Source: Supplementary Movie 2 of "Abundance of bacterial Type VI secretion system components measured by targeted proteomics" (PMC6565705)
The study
The authors use targeted mass spectrometry to count the proteins of the Type VI secretion system (T6SS), a contractile machine used against neighbouring cells, in three bacterial species. In Vibrio cholerae they compare protein amounts with T6SS assembly in live cells under different conditions.

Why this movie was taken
It is the live imaging that accompanies protein measurements after protein synthesis is blocked with chloramphenicol (1 mg/ml), added to cultures at OD600 about 1.2–1.5. V. cholerae tssB-msfGFP cells were concentrated and imaged on a thin pad. Green is TssB-msfGFP, a sheath subunit that can be free in the cytoplasm or built into a sheath. Four panels, left to right, are samples taken 0 (before treatment), 20, 45 and 90 min after the drug was added; they are separate fields, not the same cells followed. The clock at top left of each panel (min:s) runs from 00:00 to 05:00, with frames 10 s apart. Scale bar 5 µm.

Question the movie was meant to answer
Does sheath number or dynamics differ between times after chloramphenicol addition, and if so, how?

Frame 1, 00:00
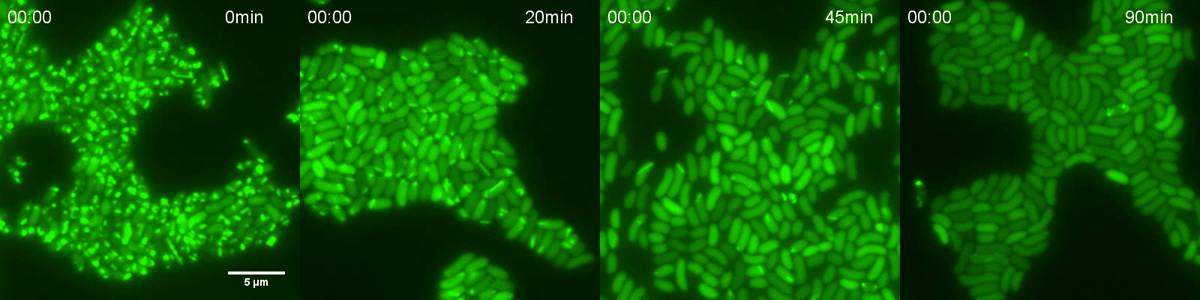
These V. cholerae cells carry a T6SS, a contractile weapon used on neighbours. In established models, a membrane-anchored baseplate starts a Hcp tube tipped by VgrG and PAAR, and TssB/TssC sheath polymerises around it across the cell. The sheath contracts within milliseconds, ejecting tube and tip, then ClpV dismantles it so the subunits can be reused. Hcp and tip proteins leave with each shot, whereas sheath protein stays, so blocking translation with chloramphenicol asks how long existing stock sustains assembly.

Before the drug, the TssB pool is heavily committed to structures: most cells hold bright foci or short rods over dim cytoplasm, and only scattered cells are evenly filled. One frame cannot tell growing sheaths from contracted ones or from sheaths seen end-on. In the 20 min sample much more TssB is diffuse, though many cells still have foci or rods. By 45 min most cells are evenly filled, with unequal brightness, but a minority still hold a thin rod, often across one cell end, or a focus; at 90 min structures are rare and the cytoplasm dimmer. Free TssB evidently remains while sheaths become scarce, so sheath subunit is probably not what runs out first; exported Hcp or tip proteins are candidates. The late dimming could reflect TssB loss or differences between fields.

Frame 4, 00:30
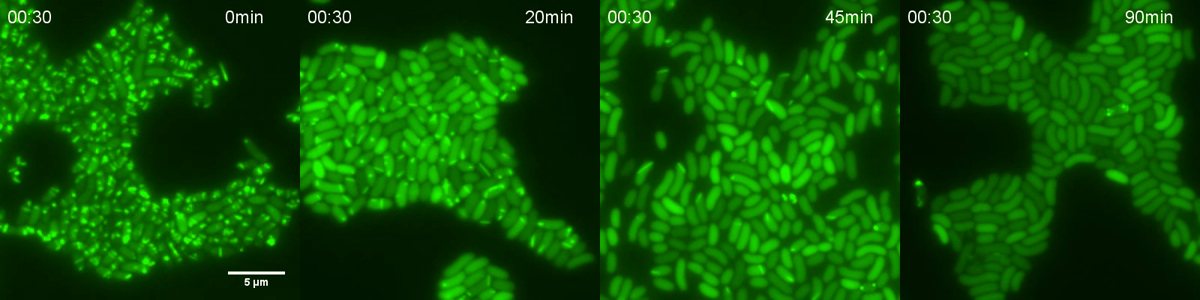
Before the drug, the T6SS is turning over its sheaths, so the abundant structures are a working population rather than a static store. Within 30 s, many foci and short rods in the 0 min sample fade, appear or change length and orientation, while others persist, and the field stays crowded with structures. One cell beside the gap in the cell layer loses much of its bright focus near one end, as expected if ClpV is taking apart a contracted sheath. Contraction itself is too fast for 10 s sampling, so I cannot assign most changes to firing.

The machine also still runs under the drug. At 20 min, a cluster of foci near the patch centre clears within 20–30 s. At 45 min, a rod at one cell end turns into a compact focus at 00:30, as expected for contraction, and foci in other cells fade, although most cells stay evenly filled. Only at 90 min is nothing seen to change: the few bright foci stay put and may be stalled sheaths or aggregates. The untreated sample has already lost about a fifth of its signal, foci and evenly filled cells alike, so bleaching is the likely cause.

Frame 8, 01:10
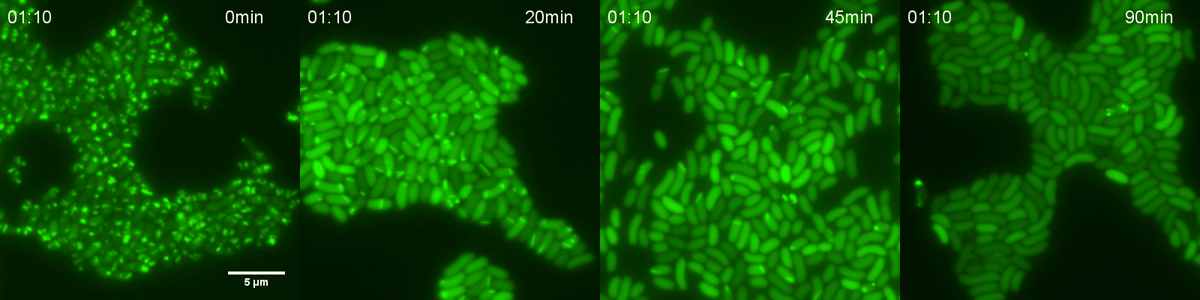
Untreated cells keep assembling and dismantling T6SS sheaths at roughly matched rates: over 40 s, foci and short rods fade in some cells and emerge in others, yet the field stays crowded. Individual structures differ in lifetime. A rod beside the gap and a pair of bright foci nearby persist throughout, probably as extended sheaths waiting to fire or stable assemblies. In another cell, elongated signal gathers into a compact bright focus over 20–30 s, which could reflect contraction or overlapping sheaths. A neighbouring cell stays evenly filled, so a cell can hold free TssB without building a visible sheath even before the drug.

At 20 min, sheaths go through the same steps: a rod along a cell in the tail of the patch gathers into a central spot by 00:40–00:50 and is gone by 01:10. At 45 min there are fewer sheaths, but they too cycle. One cell builds a new rod, about 0.9 µm long, by 00:40–00:50. In another, a polar rod shortens to a compact focus at 00:40, spreads and disappears by 01:10, the sequence expected for contraction followed by ClpV recycling. So leftover components still support complete cycles. The 90 min sample does not change, and its immobile foci could be stalled sheaths or aggregates.

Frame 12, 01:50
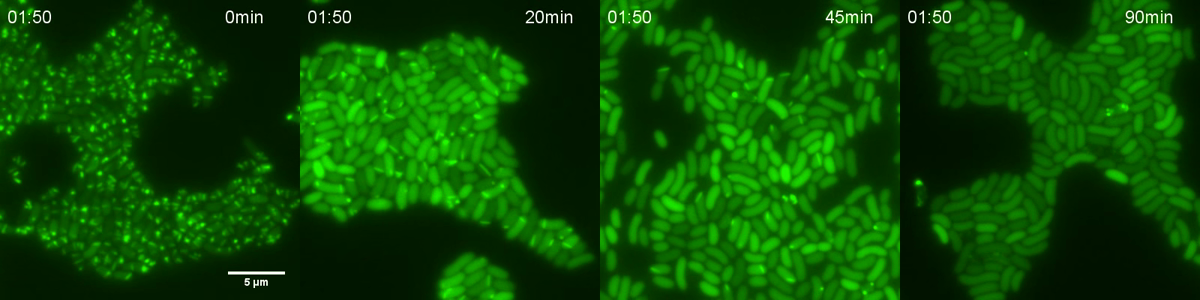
Before the drug, TssB moves both ways between free pool and sheath, and this interval catches plausible examples of each. In the bridge of cells between the two gaps, a compact focus gains a thin extension that becomes a distinct rod by about 01:30 and is still there at 01:50. That fits sheath polymerising across a cell over tens of seconds, then staying extended until it fires. Nearby, at the edge of the larger gap, a bright rod shortens to a compact focus within one 10 s step, as expected if the sheath contracted, though tilting or partial loss could look the same. A neighbouring bright cluster loosens into dimmer, elongated pieces, probably through disassembly or rebuilding.

At 20 min, a new sheath starts from one end of a cell near the patch centre at about 01:40 and lengthens by 01:50, while a rod in the adjacent cell collapses. At 45 min, a rod at the gap edge becomes a polar focus at 01:20 and is gone by 01:40, and another cell gains a rod by 01:20–01:30. Sheaths are therefore being started and apparently fired at both times, only in fewer cells, with most TssB left diffuse. The 90 min sample stays static.

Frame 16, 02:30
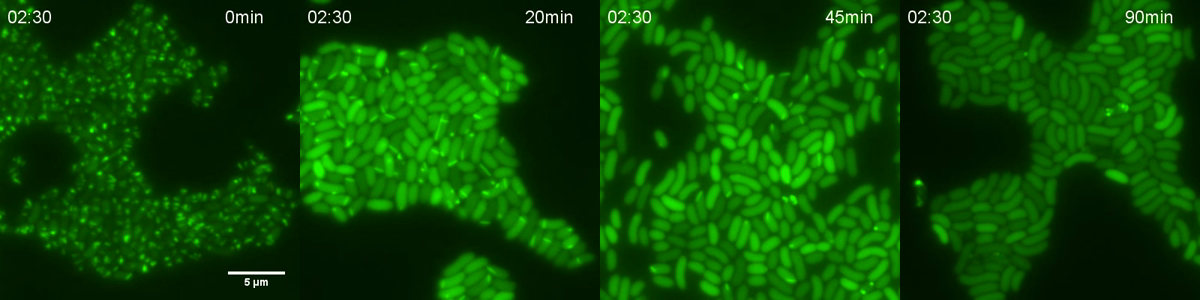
Untreated cells are returning TssB from sheaths to the free pool, and here that recycling is slow enough to follow. Below the bridge of cells between the two gaps, one bright focus dims over about 20 s and is weak by 02:30. Another, beside the smaller gap, spreads and fades over 20–40 s. Neighbouring foci stay bright, so bleaching alone cannot explain this. Gradual loss fits ClpV dismantling contracted sheaths, although drift out of focus is possible. The rod that formed in the bridge by 01:30 still spans its cell, only dimmer, so sheaths can probably wait extended for a minute or more before firing.

At 20 min, the sheath begun near the patch centre polymerises across its cell: it lengthens from about 0.9 µm at 01:50 to 1.9 µm by 02:20, roughly 40 nm/s, and is still extended at 02:30. Untreated V. cholerae sheaths grow at a similar 38 nm/s (PMC5511345), so elongation seems unimpaired. At 45 min, a thin rod in a cell by the gap is lost at 02:10, compact signal replaces it, and a rod in another cell compacts at 02:30. These look like firing from leftover parts. The 90 min sample shows no remodelling, and its free TssB remains unused.

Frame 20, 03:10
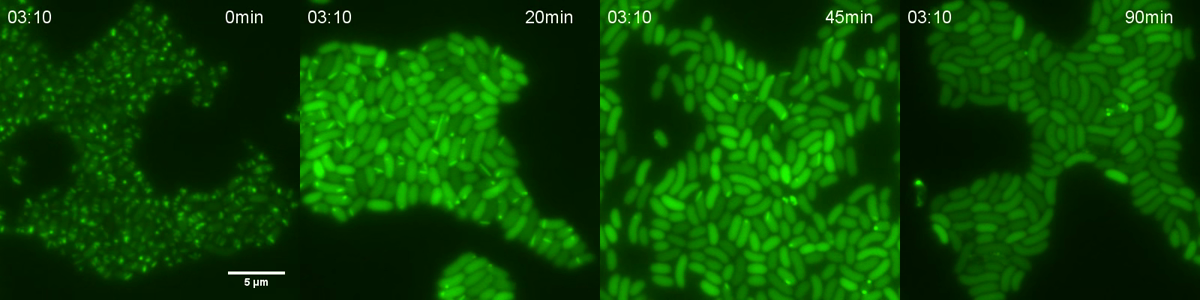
Untreated cells are still putting TssB into new structures as others fade, three minutes into imaging. Below the bridge of cells between the two gaps, a compact bright focus appears between 02:50 and 03:00 and remains at 03:10. Another, within the bridge, is distinct at 02:50–03:00 but weaker by 03:10. Such sudden, compact signal fits a sheath contracting, since polymerisation should lengthen it over several frames, though movement into focus could look similar. A bright focus at the bridge's upper end dims more gradually, consistent with disassembly. The rod that formed by 01:30 still spans its cell, so it has probably stayed unfired for over 1.5 min.

At 20 min, the newly built central rod stays extended while other sheaths finish: in the detached patch, a rod compacts at 02:50 and is gone by 03:10. At 45 min, the rod built by 00:40 stays extended until 02:40, about two minutes, then becomes a compact focus at 02:50 and spreads by 03:00–03:10. That is assembly, waiting, apparent contraction and the start of recycling in one drug-treated cell. The 90 min cells stay diffuse, and their rare foci hold position.

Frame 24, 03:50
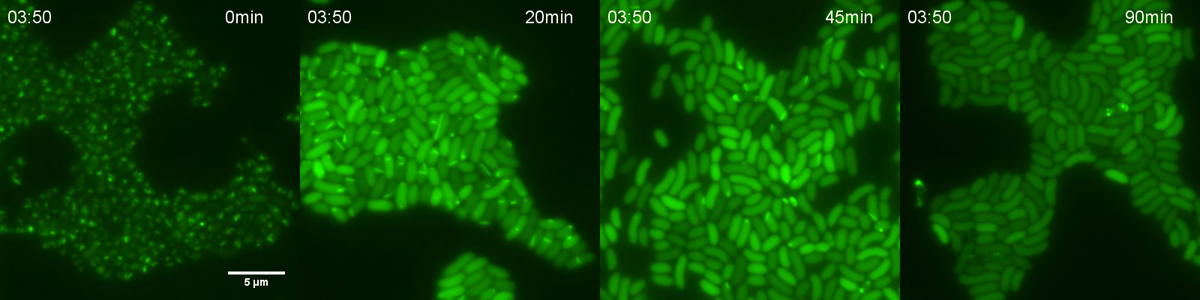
Untreated cells are again converting extended TssB structures into compact ones and then losing them, as expected for the contraction and recycling half of the T6SS cycle. At the lower end of the bridge between the two gaps, a V-shaped pair of short rods holds its form through 03:40, then becomes mostly one compact focus by 03:50. That abrupt step fits at least one sheath contracting, though tilting cannot be excluded. Close by, a compact focus, probably the one that appeared around 03:00, dims over these 40 s. If it was a contracted sheath, ClpV would be returning its subunits to the pool over tens of seconds. The long-lived rod in the bridge is recognisable until 03:40 but fainter and less complete at 03:50, so its extended phase may be ending.

At 20 min, the central rod persists, but elsewhere a short rod forms across a cell by 03:30 and a rod held for about two minutes turns compact by 03:50. At 45 min, a rod near one cell end lengthens from 03:10 to about 0.8 µm by 03:30, so new sheaths are still being started. In two other cells rods compact, at 03:20 and 03:40, and their signal then spreads or fades. The 90 min cells remain static, their diffuse TssB still unused.

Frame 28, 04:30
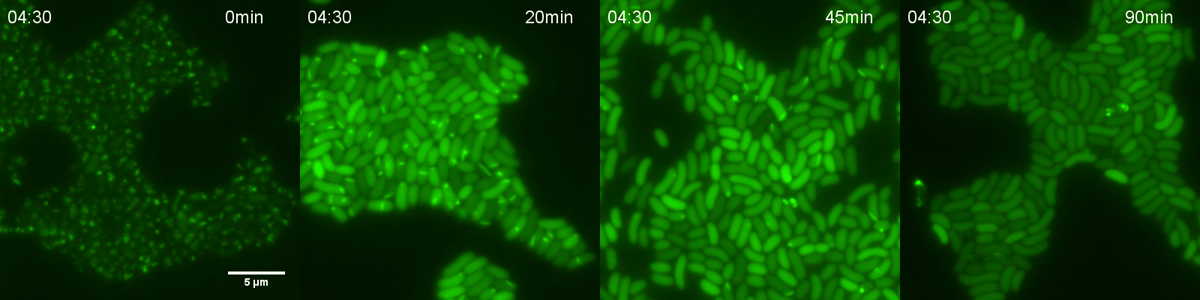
Untreated cells are still cycling TssB between sheaths and the free pool. In the upper bridge between the two gaps, a loose, elongated cluster tightens by 04:10 into a focus that is much brighter at 04:20 and persists at 04:30. That fits a sheath contracting, although the brightening takes more than one step, so tilting or merging structures remain possible. Beside it, one focus fades by 04:10 and another over about 30 s, consistent with disassembly. The focus at the bridge's lower end dims and its paired, V-like form returns, which weakens my earlier contraction reading: the structures may simply have tilted or overlapped.

At 20 min, the central rod fires, as far as its shape can tell: it drops from about 2.1 µm at 04:00 to 1.3 µm at 04:10, then fades by 04:30. Contraction to about half length followed by disassembly over tens of seconds is the known V. cholerae sequence (PMC4632598), so a sheath built after 20 min of drug can stay extended for nearly two minutes and still contract. At 45 min, a rod present since the start becomes a compact focus at 04:10, shifts within its cell and fades by 04:30, while two newer rods stay extended. The 90 min cells do not change; their rare foci stay put.

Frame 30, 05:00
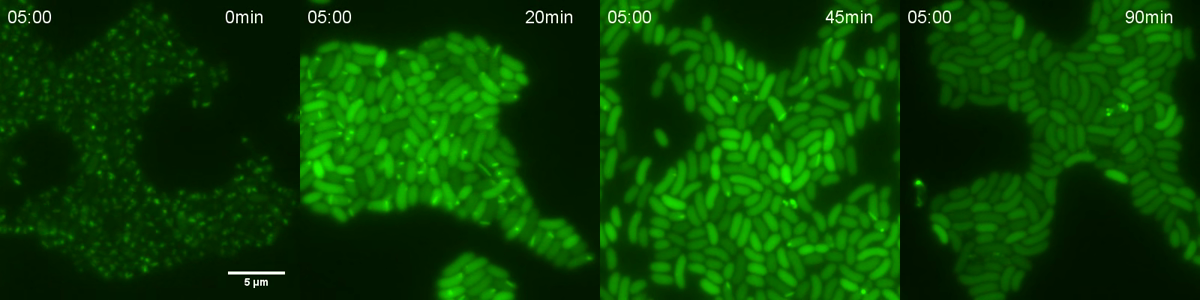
Untreated cells end the recording still working through the T6SS cycle. In the bridge between the two gaps, a short rod gathers into a compact focus between 04:30 and 05:00, and below the bridge a faint elongated structure becomes a distinct focus by 05:00. Both fit sheath contraction, though the first tightens gradually enough that tilting is possible. A nearby focus weakens, as expected during disassembly, while the bright focus in the upper bridge persists, so compact assemblies differ in lifetime.

At 20 min, several rods remain extended near the base of the cell tail, but the sample now has roughly half the bright structures it began with, whereas the untreated number has held steady. At 45 min this interval is quiet: two newer rods stay extended and one cell gains a focus. The 90 min sample does not visibly change.

Across the movie, cells longer on chloramphenicol have fewer sheaths despite plentiful free TssB, but the sheaths they do make at 20 and 45 min still appear to grow, contract and disassemble. The drug's effect is therefore mainly on how often a sheath is started, until no turnover is visible at 90 min. Probably an exported part such as Hcp or VgrG runs short, but TssB alone cannot identify which, or exclude indirect effects of the drug.

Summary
*V. cholerae* polymerises TssB/TssC sheath around an Hcp tube. In established models, contraction ejects tube and tip, and ClpV recycles the sheath. Before chloramphenicol, most TssB sits in many foci and short rods. Structures form, compact and fade throughout, and their number stays steady for five minutes, so assembly and disassembly are roughly matched. One rod appears by about 01:30 and is recognisable until about 03:40; several foci fade over 20–40 s.

After 20 min of drug, TssB is largely diffuse, yet many cells still remodel rods and foci. One central sheath grows from about 01:40 to 02:20 at roughly 40 nm/s, stays extended until 04:00, shortens to little over half by 04:10 and is gone soon after. At 45 min most cells are diffuse, but the minority with sheaths still cycle: one rod is built by 00:40, waits two minutes, compacts at 02:50 and disappears by about 03:20. At 90 min structures are rare and immobile, with dimmer cytoplasm. Free subunit thus remains while sheaths become scarce.

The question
Yes. Sheath number falls with time after chloramphenicol. At 00:00 an automated count gives roughly 70, 23, 8 and 2 bright structures per 100 µm² of cell layer at 0, 20, 45 and 90 min; the last three include some false detections. Dynamics change differently. At 20 and 45 min fewer sheaths are started, but individual ones still grow, shorten abruptly and fade (20 min: 01:50 to 04:30; 45 min: 00:30 to 04:30). Only at 90 min is no turnover visible over five minutes.

The direction is clear, rates only partly. Sampling at 10 s misses contraction itself, crowding hides individual sheaths at 0 min, and each time is a separate field. The 0 min field loses about three quarters of its signal, against 6–22% in the treated fields and about 13% in other untreated fields of this study at similar density, so it was probably bleached harder. The images exclude complete loss of TssB but do not identify the limiting component. Exported Hcp, VgrG or PAAR are candidates; a non-exported part is not excluded, since untreated cells lacking baseplate protein TssE (Supplementary Movie 4) are also mostly diffuse with few structures.

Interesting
1. At 20 and 45 min, few cells start sheaths, yet those sheaths grow and fire apparently normally; one at 20 min reaches about 2 µm. Initiation may run short before elongation, favouring tip proteins over Hcp. In other work, cells lacking *vgrG1* and *vasX* made about a third as many sheaths with normal dynamics, cells lacking *vgrG2* made none, and scarce sheath or tube subunit gave only short sheaths (PMC5511345). Confidence is low to moderate, because tilt affects length and typical lengths hardly differ from untreated. Test: measure sheath length and number in 3D, then vary VgrG, PAAR or Hcp separately before adding drug.

2. The 20 min sample loses about half its bright structures between 00:00 and 05:00, while the untreated number is steady. Depletion may be continuing on the pad. I am fairly sure of the fall, less of its cause, since a small loss of focus would add to it. Test: image fresh fields from the same culture at matched times.

3. A few cells at 90 min keep bright foci in place from 00:00 to 05:00. These could be aggregates, stalled sheaths or contracted sheaths that ClpV does not dismantle. Confidence in the persistence is high, in its identity low. Test: co-image ClpV and baseplate markers, with photobleaching recovery.

